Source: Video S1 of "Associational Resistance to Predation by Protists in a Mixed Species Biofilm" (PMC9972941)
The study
The authors grow single and mixed species biofilms of Pseudomonas aeruginosa, Pseudomonas protegens and Klebsiella pneumoniae, add the grazing ciliate Tetrahymena pyriformis, and test how bacteria and predator affect each other, including the role of compounds the bacteria make.

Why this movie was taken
P. aeruginosa secretes rhamnolipids, which are amphiphilic glycolipids. The movie goes with the tests in which T. pyriformis was exposed to rhamnolipids. The ciliates are the wild-type strain CCAP 1630/1F. The view is a single panel of greyscale light microscopy, with no fluorescent marker mentioned. In the plate assays the purified product was 95% di-rhamnolipid, used at 0.01 to 0.5 g per litre with about 1,000 ciliates per mL in M9 medium; the concentration used in this movie, the moment of addition and the frame interval are not stated. No clock is printed, and many frames are repeats. Scale bar 50 µm.

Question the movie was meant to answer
Does exposure to rhamnolipids change the shape, movement or integrity of T. pyriformis cells, and if so, how?

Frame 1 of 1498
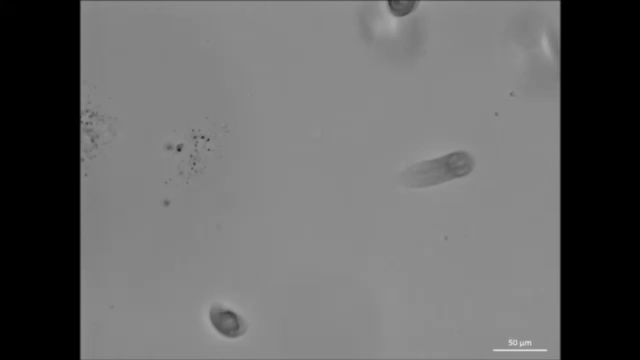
Tetrahymena pyriformis is a pear-shaped, single-celled grazer. Rows of beating cilia drive its swimming, an oral apparatus sweeps bacteria into food vacuoles, and a contractile vacuole expels the water that enters by osmosis. Its shape is held by a cortex of plasma membrane, underlying flattened alveolar sacs and a microtubule-rich cytoskeleton. Rhamnolipids are surfactants that can insert into lipid bilayers [PMC6429473], so the experiment asks whether they breach this surface. If they do, the ciliary membrane could fail and stop swimming, or the plasma membrane could leak, letting the cell swell, round up and burst.

Several ciliates are still swimming. The cell at right is smeared over roughly 65 µm, with a sharp dark-rimmed head and a faded trail, because it travelled during the exposure; two others at the upper edge lie out of focus. The lower cell is smeared too: a dark ring about 25 µm wide sits inside a fainter outline about 40 µm long, so it was probably also moving, and neither its taper nor a round internal body can be read from this frame.

Two loose patches of granules lie at left with no enclosing cell boundary. They may be the spilled contents of ciliates that have already lysed, in which case exposure began before filming, but clumped bacteria or debris would look similar. One still frame cannot settle this.

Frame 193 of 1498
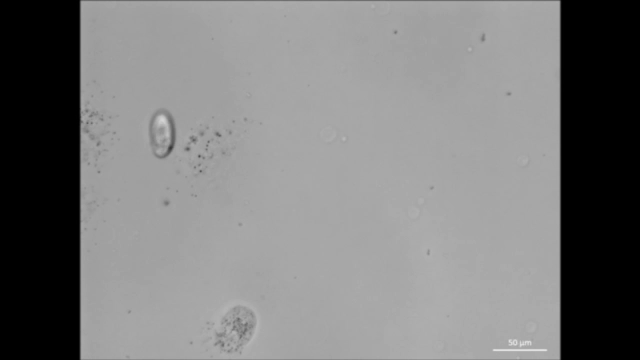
Most visible ciliates are still swimming while one near the lower edge stops and lyses. Up to about frame 151, blurred, streaked or curved cells change place by tens of micrometres between almost all successive exposures, some turning tightly; after that few are seen. One of the last swims in at left and comes to rest, smooth and elongated, beside a granule patch.

The lysing cell is already a compact, dark-rimmed oval about 28 by 24 µm by frame 13 and no longer travels, so effective swimming has stopped; a tapered cell seen partly end-on would look similar. A small clump of granules emerges at its side at frame 37, suggesting a small local breach, before the body becomes fully round at about 25 µm and swells to about 34 µm, its interior turning pale and granular. Now its outline is open on that same side and cytoplasmic granules spill out, while the opposite edge still holds a curved boundary.

This order fits rhamnolipids making the plasma membrane leaky: a breach first, then water entering faster than the contractile vacuole can expel it, until the weakened surface gives way. That mechanism is inferred, and without an untreated control, coverslip pressure could also contribute. The spill resembles the older granule patches, strengthening the view that they are lysed ciliates. Cells do not fail together.

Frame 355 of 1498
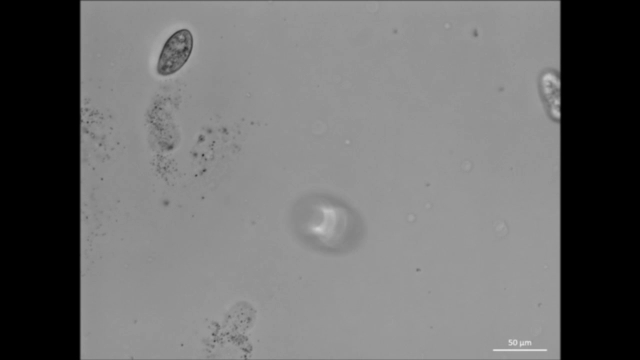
A second ciliate, the one that lay intact beside the granule patch, now lyses, so the first burst was not a one-off. This cell leaks before it rounds: while still elongated, it pushes a granule-filled lobe out of its lower end, probably a bleb where the membrane has come away from the cortex, and the lobe soon breaks into loose granules. The body then shortens and swells into a sphere of about 33 µm. Swelling after a leak implies that the breach was partly plugged or resealed while water kept entering. The opposite end then opens, and the cell collapses into a pale, curved remnant. A swimming ciliate brushes past this open end just as the collapse happens, so the last step may owe something to the passing cell's push or water flow.

That passing ciliate shows loss of locomotion in a single cell. It moves over 100 µm along its long axis between two exposures, then stops just above the remnant and stays there, tapered and sharply bounded, about 49 µm long. Stopping therefore comes before any visible change of shape, although contact with the bottom or the debris could also halt it. One other cell still swims through the field at about frames 253–265.

The first lysed ciliate keeps emptying, but a faint rim persists, perhaps cortical material that outlasts the bilayer. Ciliates lying far out of focus show the chamber is deeper than one cell, which weakens the coverslip-pressure explanation; rhamnolipid damage remains the likelier, though uncontrolled, cause.

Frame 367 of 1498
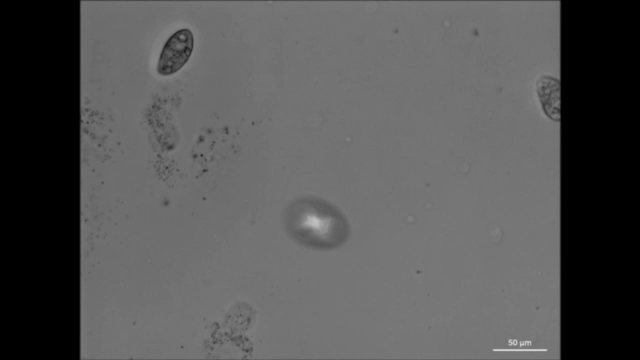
No further ciliate lyses over this short step. The tapered cell above the remnants stays in place and keeps its sharp outline, about 50 µm long, so its cortex still holds shape although it is no longer travelling. A clear, round compartment now shows near its broader end. This could be the contractile vacuole filling, which in *Tetrahymena* sits toward the posterior, but a food vacuole or a slight roll of the cell would look the same. If it is the contractile vacuole, this cell is still pumping out water.

The two other ciliates shift slightly and come closer to focus. The one at the edge shows a continuous boundary around a vacuole-rich interior, so it too appears unbroken. Such small displacements could be slow swimming or passive drift.

The lysed remnants barely spread, suggesting that rapid emptying is over and cortical material holds some granules together. The overall dimming is illumination.

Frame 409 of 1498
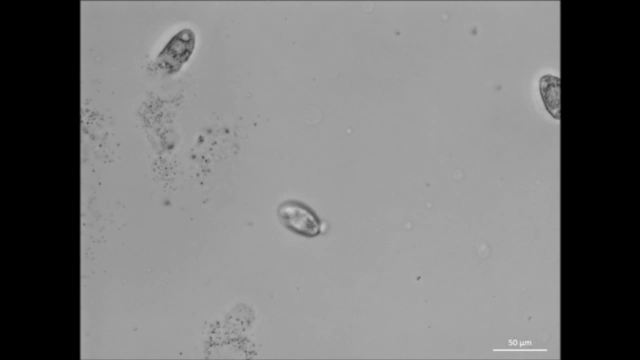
A third ciliate is now lysing, and it opens at one end without first rounding up. The stationary cell pushes a small dark lobe out of its slightly narrower end. That end then gives way across its width and granules spill out, while the flanks and broader end keep their outline. Which pole this is remains uncertain. The cell swam in with the opposite end leading, which would make the leaking end posterior; but the clear compartment persists at that leading end, and if it is the contractile vacuole, whose pores lie near the posterior end in Tetrahymena thermophila [PMC10565251], the leaking end would be anterior, near the oral apparatus. With no visible swelling beforehand, rhamnolipids may be rupturing the membrane locally, and osmotic swelling does not have to come first. The persisting compartment gave no sign of protecting the cell.

The central ciliate comes steadily into focus without turning, which favours passive settling over swimming. A small clear bulge has just appeared at one end, possibly a membrane bleb and an early sign of damage. The ciliate at the edge still looks intact.

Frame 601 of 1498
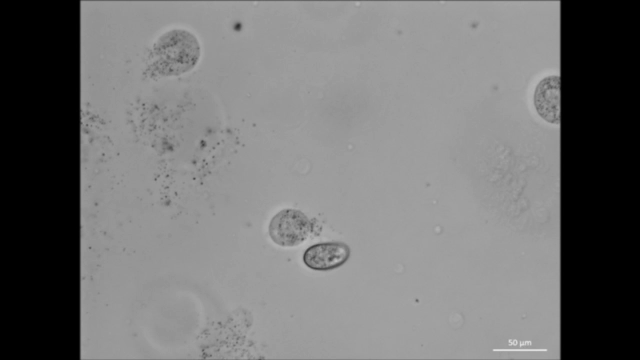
The ciliates so far share a sequence: the surface opens at one pole, then the body takes up water. The central cell shortens, and granules emerge where its small bulge was, supporting the bleb reading. It then swells steadily into a pale body about 38 µm across while still leaking there. A clear compartment, possibly the contractile vacuole, appears opposite the leak and is then lost from view.

The third ciliate, open earlier, also swells, reaching about 44 µm and losing its clear compartment, so water uptake continues or even begins after the breach. Extruded cytoplasm probably plugs the opening partly while rhamnolipid-loosened membrane and cortex yield to incoming water; the paling interior fits dilution.

The ciliate at the edge has rounded and turned granular with no visible spill, so not every cell leaks first, although part of it is hidden.

Swimming is now rare. One blurred ciliate passes at about frames 433–439. Another swims in near the end, covering about 80 µm and turning between two exposures, then stops beside the leaking cell. It is still smooth, tapered and closed, so again a cell halts before it loses shape, and susceptibility or exposure time varies between cells.

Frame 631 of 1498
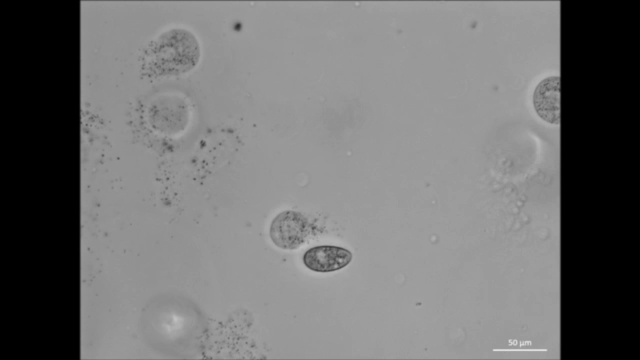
The two breached ciliates are now losing contents rather than swelling. The central cell stays near 37 µm while its granules trickle farther out from the same pole, and the third cell's spill loosens and spreads from its open end. Their remaining rims hold, so the leak probably relieves pressure as fast as water enters. A rounder body becomes clearer inside each, possibly the macronucleus as the cytoplasm thins, though a vacuole is possible.

More ciliates are sinking from above: three blurred rings, two over older remnants and one beside a granule patch, tighten toward focus almost in place while the lysed cells stay sharp. Sinking without travelling suggests that rhamnolipid exposure stops effective swimming before lysis, but individual cilia cannot be seen. Whether these cells are already rounded is unclear while defocused.

The tapered newcomer that swam in beside the leaking cell does not leave. It comes fully into focus and shifts only a few micrometres, so its stop is lasting so far, yet its outline remains unbroken and about 26 µm wide. The rounded edge cell still shows no spill.

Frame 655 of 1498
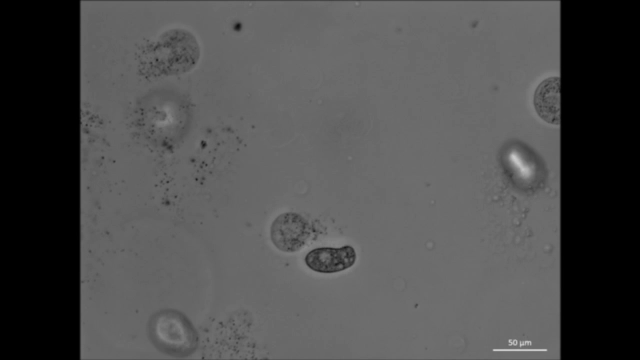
The intact tapered ciliate beside the leaking cell is now changing shape at one pole. Its narrower end broadens, then bends into a blunt lobe with a notch in the flank facing its neighbour, while the broader end stays smooth. Membrane and cortex may be yielding locally, but a flexing or rolling living cell would look the same, and the pole cannot be identified as anterior or posterior. No granules escape, and the body remains about 47 by 25 µm, so this happens without any visible breach or swelling.

The sinking cells partly answer the earlier question about rounding: two now resolve as ovals, at the right and lower left, so they probably reach the bottom still elongated. That fits loss of effective swimming before loss of shape.

The two breached cells hold their size as granules slowly disperse, and the edge cell still shows no spill.

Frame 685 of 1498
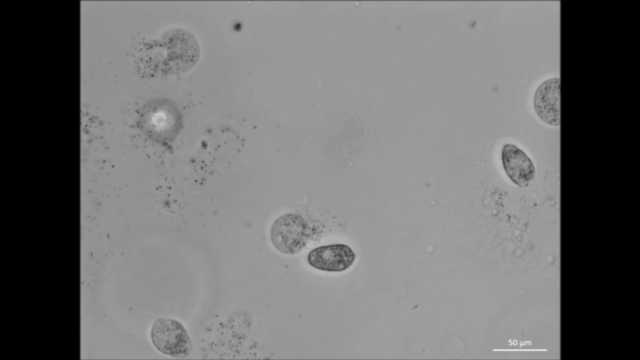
The ciliate beside the leaking cell smooths its notch without spilling, so the bend was reversible and not the start of a breach. Its lobe draws in over the interval, leaving a regular oval about 45 µm long and slightly stubbier than before. Either a living cell flexed or rolled, or its cortex is slackening and beginning to round; the outline cannot separate these.

Two arriving ciliates, at right and lower left, resolve as ovals of about 39–45 µm, so they reach the bottom before losing their shape completely, though the lower-left one is already plump at about 33 µm wide. The debris beneath the right-hand cell sharpens as well, while granules and lysed cells elsewhere do not, so this debris is itself sinking to the bottom and the arrivals are genuine settling rather than refocusing. The right-hand cell's lower pole, smooth when it first came into focus, now looks ragged, possibly the start of blebbing at one pole. Neither cell visibly spills.

The already breached cells pale slightly at nearly constant size, fitting slow loss and dilution of contents through an open pole. The edge cell remains round without visible spill.

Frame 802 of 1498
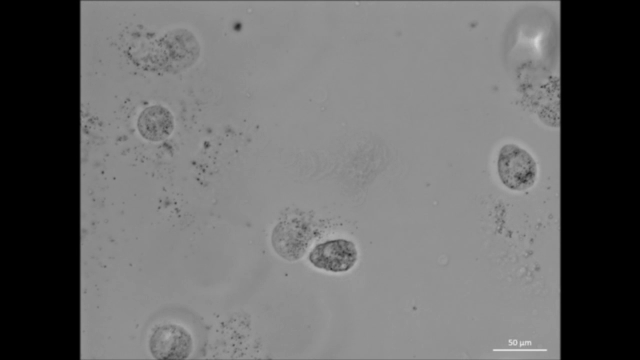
The edge ciliate completes the reverse order of failure: it rounded without visible spill, and now its surface opens on one flank. Its rim first roughens, then granules pour out quickly and spread more slowly, while the opposite rim keeps its curve. Swelling can therefore come before a visible breach as well as after one, although part of this cell lies out of view.

The right-hand ciliate is swelling too, widening from about 27 to 36 µm at nearly unchanged length. The pole that looked ragged has smoothed without spilling, so water is probably entering through a membrane made permeable but not yet torn, as the cortex yields sideways. The lower-left cell rounds as well, and the ciliate beside the leaking cell broadens from about 26 to 31 µm; neither visibly spills. Another ciliate is sinking over the lower-left cell: a wide faint ring with a bright focus tightens onto it.

The ciliate settling over the old remnants comes into focus as a sphere of about 34 µm, so some cells may round before they settle. The central breached cell loses a wider stretch of rim, suggesting that its cortex keeps weakening after the first leak.

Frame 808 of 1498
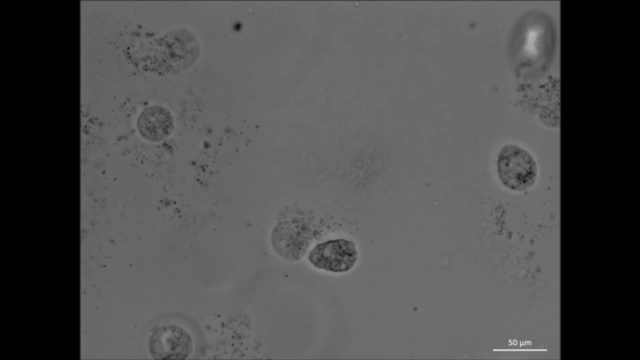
No further ciliate opens over this short step. The clearest change is in the ciliate above the spilled edge cell: its blurred image tightens from a broad shape into an elongated oval while it barely moves sideways, and the cells and debris below keep their focus. It is probably settling rather than travelling, and it seems to be doing so before rounding, so loss of effective swimming still precedes loss of shape in at least some cells. Defocus hides its surface and true size.

The right-hand ciliate has paused its visible widening at about 36 by 43 µm. Its granules shift slightly inside an unbroken outline, so its membrane still retains the large contents even if it already lets water through. The ciliate beside the leaking cell also stays closed, and the edge cell's granules hardly spread further, which fits its initial fast outflow being over. The overall dimming is illumination, not dilution of cytoplasm.

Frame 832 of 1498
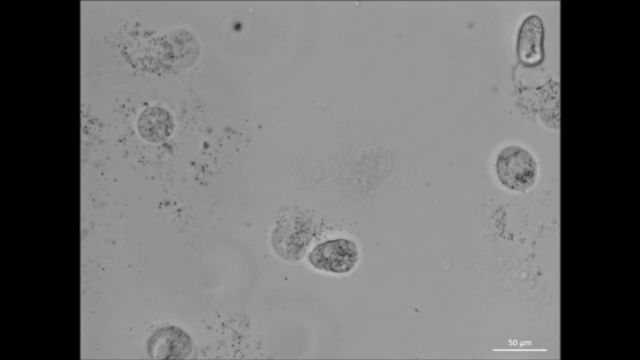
The ciliate above the spilled edge cell now proves to be intact and elongated, about 50 by 25 µm. Its boundary is smooth and continuous around dark granules, and one flank has a slight waist. This strengthens the reading that some cells stop travelling effectively while membrane and cortex still hold their shape. Its position barely changes while the lysed cells and debris keep their focus, so it is settling rather than swimming.

The right-hand ciliate creeps onward after its pause: its angular outline smooths into a fuller oval of about 38 by 42 µm, still closed. Slow water entry against a yielding cortex would explain this, but the paler interior partly reflects brighter illumination.

The lower-left cell probably begins to leak. Fine granules appear outside one stretch of its upper rim and grow into a small row, while the rest of the rim holds. A pale, crescent-edged round body now shows within its outline, just where a second, defocused ciliate had been sinking onto it, so this may be the overlying cell rather than a vacuole, and which of the two leaks is uncertain. The ciliate beside the leaking cell stays closed.

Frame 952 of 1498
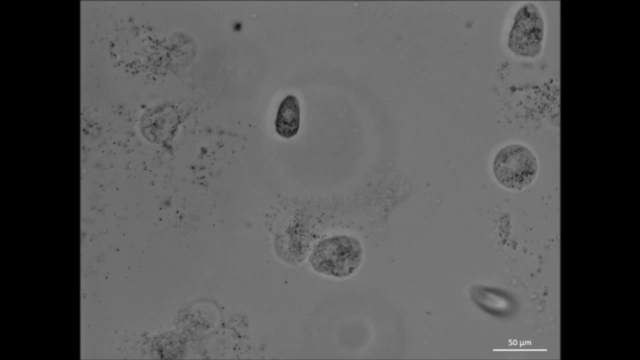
Two more ciliates lyse, both as already swollen, rounded cells. The lower-left cell goes first: its leak widens, its rim breaks up soon after the interval begins and granules spread from it, while the pale body seen in its outline, possibly part of the ciliate that sank onto it, is lost from view. The sphere over the old remnants holds its shape much longer, then pales and rapidly collapses into an angular, broken outline. Its cortex probably loses support once the membrane opens and internal pressure drops.

Cells still closed are at earlier stages. The ciliate beside the leaking cell loses its taper and widens from about 33 to 38 µm, the right-hand cell becomes nearly circular, and the upper-right ciliate bulges unevenly. These changes fit water entry against a weakening cortex.

A slim ciliate moves in, shifting about 50 µm between two exposures near frame 880, then stays in place as it sinks into focus above the centre. It is closed, but one end turns blunt and it shortens from about 48 to 43 µm, possibly early cortical change or just tilt. A pale, thin-rimmed sphere surrounded on one side by granules comes into focus beside the lower-left spill, probably a cell that emptied before settling. Right at the end another blurred, elongated swimmer enters near the right-hand cells.

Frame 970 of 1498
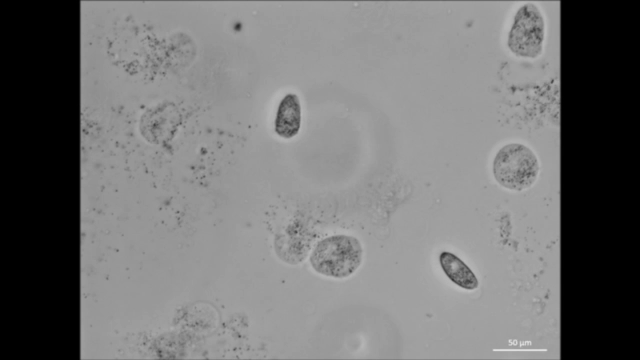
A newly arrived ciliate probably loses its locomotion here while its surface is still intact. It moves roughly 46 µm and reorients early in the interval, then stays put as its outline and interior sharpen. Its slim, tapered body, about 46 by 21 µm, shows no visible breach, so the cortex still holds shape. The sideways jump and change of heading look more like a last bout of swimming than pure sinking, although drift is possible, since the ciliates nearby barely shift. This repeats the halt of other elongated cells that swam in and never left, and supports stopping before rounding; early damage to cilia or their membrane by rhamnolipids is one possible cause. A brief pause, or contact with the bottom, would look the same this soon after arrival.

The cells already swollen change only slightly. The ciliate beside the leaking cell smooths its angular flank and the right-hand sphere stays near 43 µm, both closed, while the central slim ciliate holds at about 44 µm. No new lysis occurs, and their paler interiors mostly follow the brighter illumination.

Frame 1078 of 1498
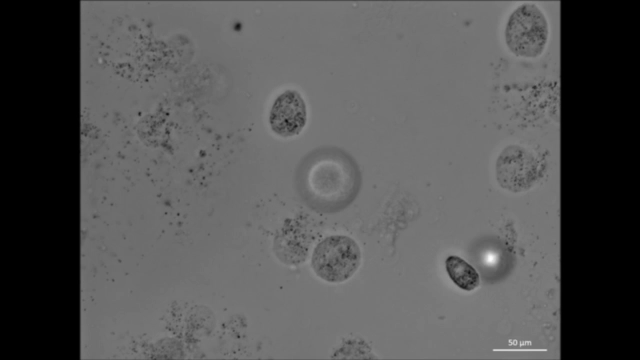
The right-hand ciliate finally breaches after its long closed swelling: granules break through one flank and then trickle out, while the rest of its rim stays curved at about 42 µm. Slow water entry probably stretched a weakened surface until it failed locally, and the standing rim again suggests cortex outlasting membrane.

The slim newcomer never swims off, so its stop was no brief pause. One end turns blunt and knobbed, then the body shortens fairly quickly from about 46 to 40 µm and thickens slightly, without spilling. This puts immobility before cortical failure within one cell.

The central slim ciliate widens from about 23 to 34 µm at nearly constant length, the upper-right cell fills into a smooth oval, and the leaking cell's neighbour becomes nearly round. All three stay closed, consistent with swelling against a yielding cortex.

At the lower edge, a settling cell sharpens already granular and ragged, so some ciliates may rupture before reaching the bottom. Two more blurred bodies approach focus; both cast a ring that narrows to a bright central spot, much weaker for the larger one above the leaking cell, and neither travels.

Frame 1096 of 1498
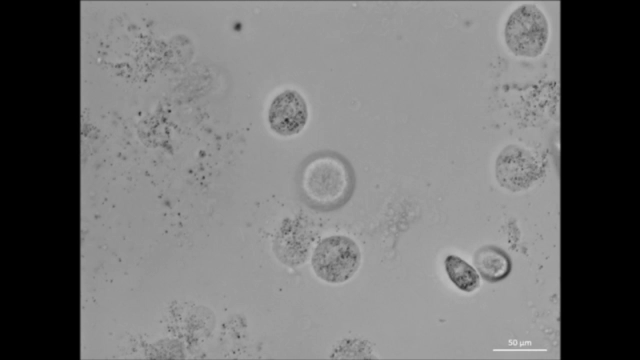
No ciliate visibly opens over this short step; the main event is the arrival of another one beside the slim stationary cell. Its blurred image tightens in place into a closed, nearly round outline about 33 µm across, while its neighbours keep their focus, so it is probably sinking without effective swimming. It may already have rounded in suspension, which would add to the cells that lose shape before reaching the bottom, but a tapered cell seen end-on would look similar.

The larger central body also nears focus as a pale disc of roughly 40 µm. On its way down it had focused light to a bright spot too, but much more weakly than the smaller cell. A weaker lens is what a larger body with cytoplasm diluted by water would give, though unequal size and curvature alone could explain part of it.

The ciliate above it rounds very slightly, the slim cell keeps its taper, and the leaking cell's neighbour stays closed. The right-hand cell still holds its rim around the earlier breach, fitting slow leakage. Another blurred body appears at the edge beside it.

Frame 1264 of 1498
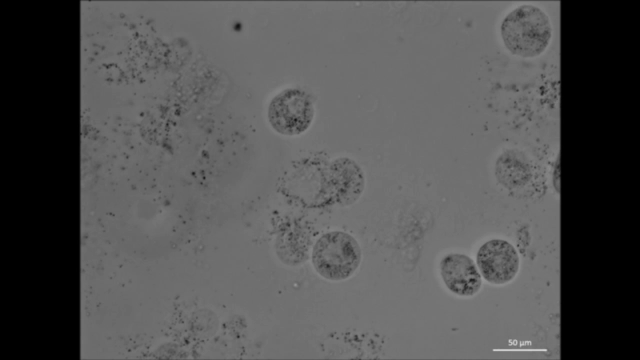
Another ciliate ruptures here while most of the closed ones swell toward spheres. The large central body comes into focus pale, rimmed on one side and already ragged on the other, supporting the idea that its cytoplasm was diluted. The ragged edge dissolves into granules, which spread quickly and more slowly later, leaving a granule ring around a clear area beside a curved remnant. That remnant is probably cortex still holding contents.

The slim cell and its neighbour show the earlier step. The slim one widens from about 23 to 33 µm at nearly constant length. Its neighbour, which arrived as a short oval and so was only partly rounded, becomes a roughly 40 µm sphere. The upper-right cell and the ciliate above the centre also fill out sideways. Broadening without lengthening fits water entering against a slackening cortex. At the end, the ciliate above the centre, now about 43 µm, shows a pale, granule-poor pocket against one flank, possibly a bleb beginning to form.

The right-hand cell's rim draws in from about 42 to 34 µm as granules gather outside, so its cortex can recoil once pressure is lost. The lower-edge cell is reduced to scattered granules.

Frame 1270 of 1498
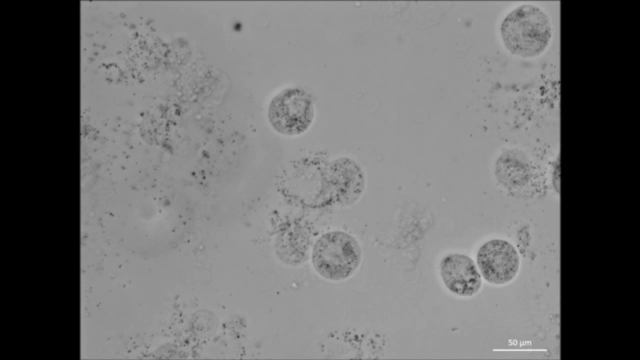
No ciliate spills or measurably swells over this short step, but the cell above the centre is preparing to fail. Its pale, granule-poor pocket enlarges against one flank, and the rim there blurs into a slight shoulder while the rest stays smooth. Membrane is probably lifting off the cortex at this spot, or fluid is collecting beneath it.

The other four closed cells keep continuous outlines, from the plump oval that was once slim, still about 33 µm wide, to the leaking cell's neighbour at about 45 µm and the upper-right sphere at about 47 µm. Their surfaces still retain granules and large organelles even if water and small solutes already cross the membrane. The larger two exceed the size at which several earlier cells failed, so bursting probably depends on how far each cell's membrane and cortex have weakened, rather than on one critical diameter.

The recently ruptured central cell keeps its granule ring and curved remnant almost unchanged, fitting slow diffusion after its fast outflow. The paler interiors across the field follow brighter illumination, not dilution. A broad, faint ring around a bright spot beside the left-hand debris is probably another ciliate far above focus, but its condition cannot be judged yet.

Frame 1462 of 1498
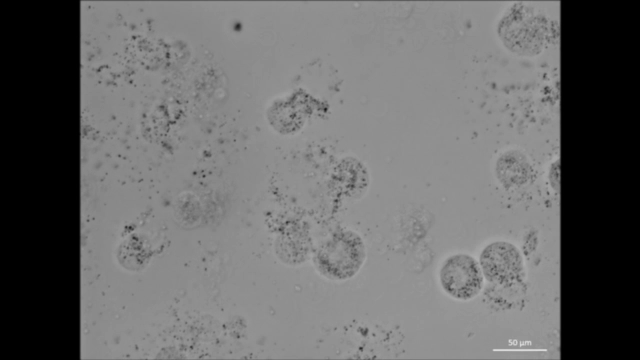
The ciliates now fail in close succession, leaving one fully visible cell closed: the once-slim ciliate, which has swollen to about 40 µm. The cell above the centre shows how a breach unfolds. Its pale pocket balloons from one flank as a thin-walled lobe, probably membrane lifting off the cortex. The wall breaks into a faint granule ring, the body draws in from about 42 to 34 µm, and a thick tongue of granules emerges more slowly. Water pressure probably bursts the unsupported lobe, letting the remaining cortex recoil. The ring left by the earlier central rupture may therefore also mark a burst lobe.

The upper-right sphere opens on one flank at about the same time, around frame 1282, and the slim cell's neighbour swells to about 43 µm before spilling from its lower pole near 1372. The leaking cell's neighbour turns pale and ragged at one edge, probably also breached. All these cells took up water while closed before they opened.

Two new arrivals settle at left without travelling. One lands as a granular sphere and soon opens; the other sheds granules while still above focus, strengthening the case that rupture needs no contact with the bottom. Rhamnolipids remain the likely cause, without a control here.

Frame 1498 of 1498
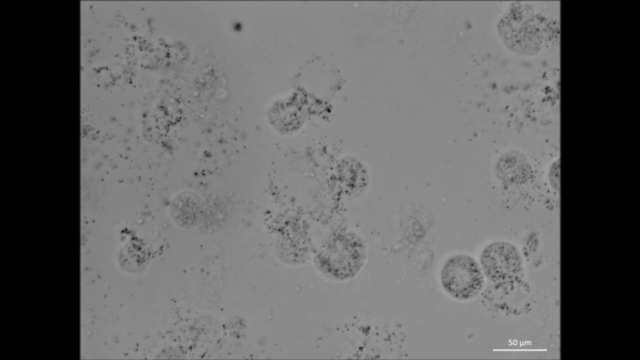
The remaining ciliates are mostly draining now, and no new cell opens. The once-slim cell is still closed at about 40 µm, its granules shifting inside a smooth rim, so its membrane holds even though its pear shape has gone. Its neighbour keeps passing granules through its open lower pole into the thin lobe beneath, while its upper rim stays curved. The lower-left arrival pushes a denser clump of granules out of its upper side, and the cell above the centre widens its tongue slightly. Each probably has a torn membrane, with cortex still supporting the unbroken side. The other left-hand arrival shows a clearer rim beside its granule cloud, fitting a breach before it settled.

Overall, exposed ciliates stop travelling, lose their taper, swell and rupture, with the breach coming before or after swelling. This fits rhamnolipids permeabilising and weakening the cell surface. Without an untreated control or known dose, the movie cannot prove that cause, and individual cilia were never resolved.

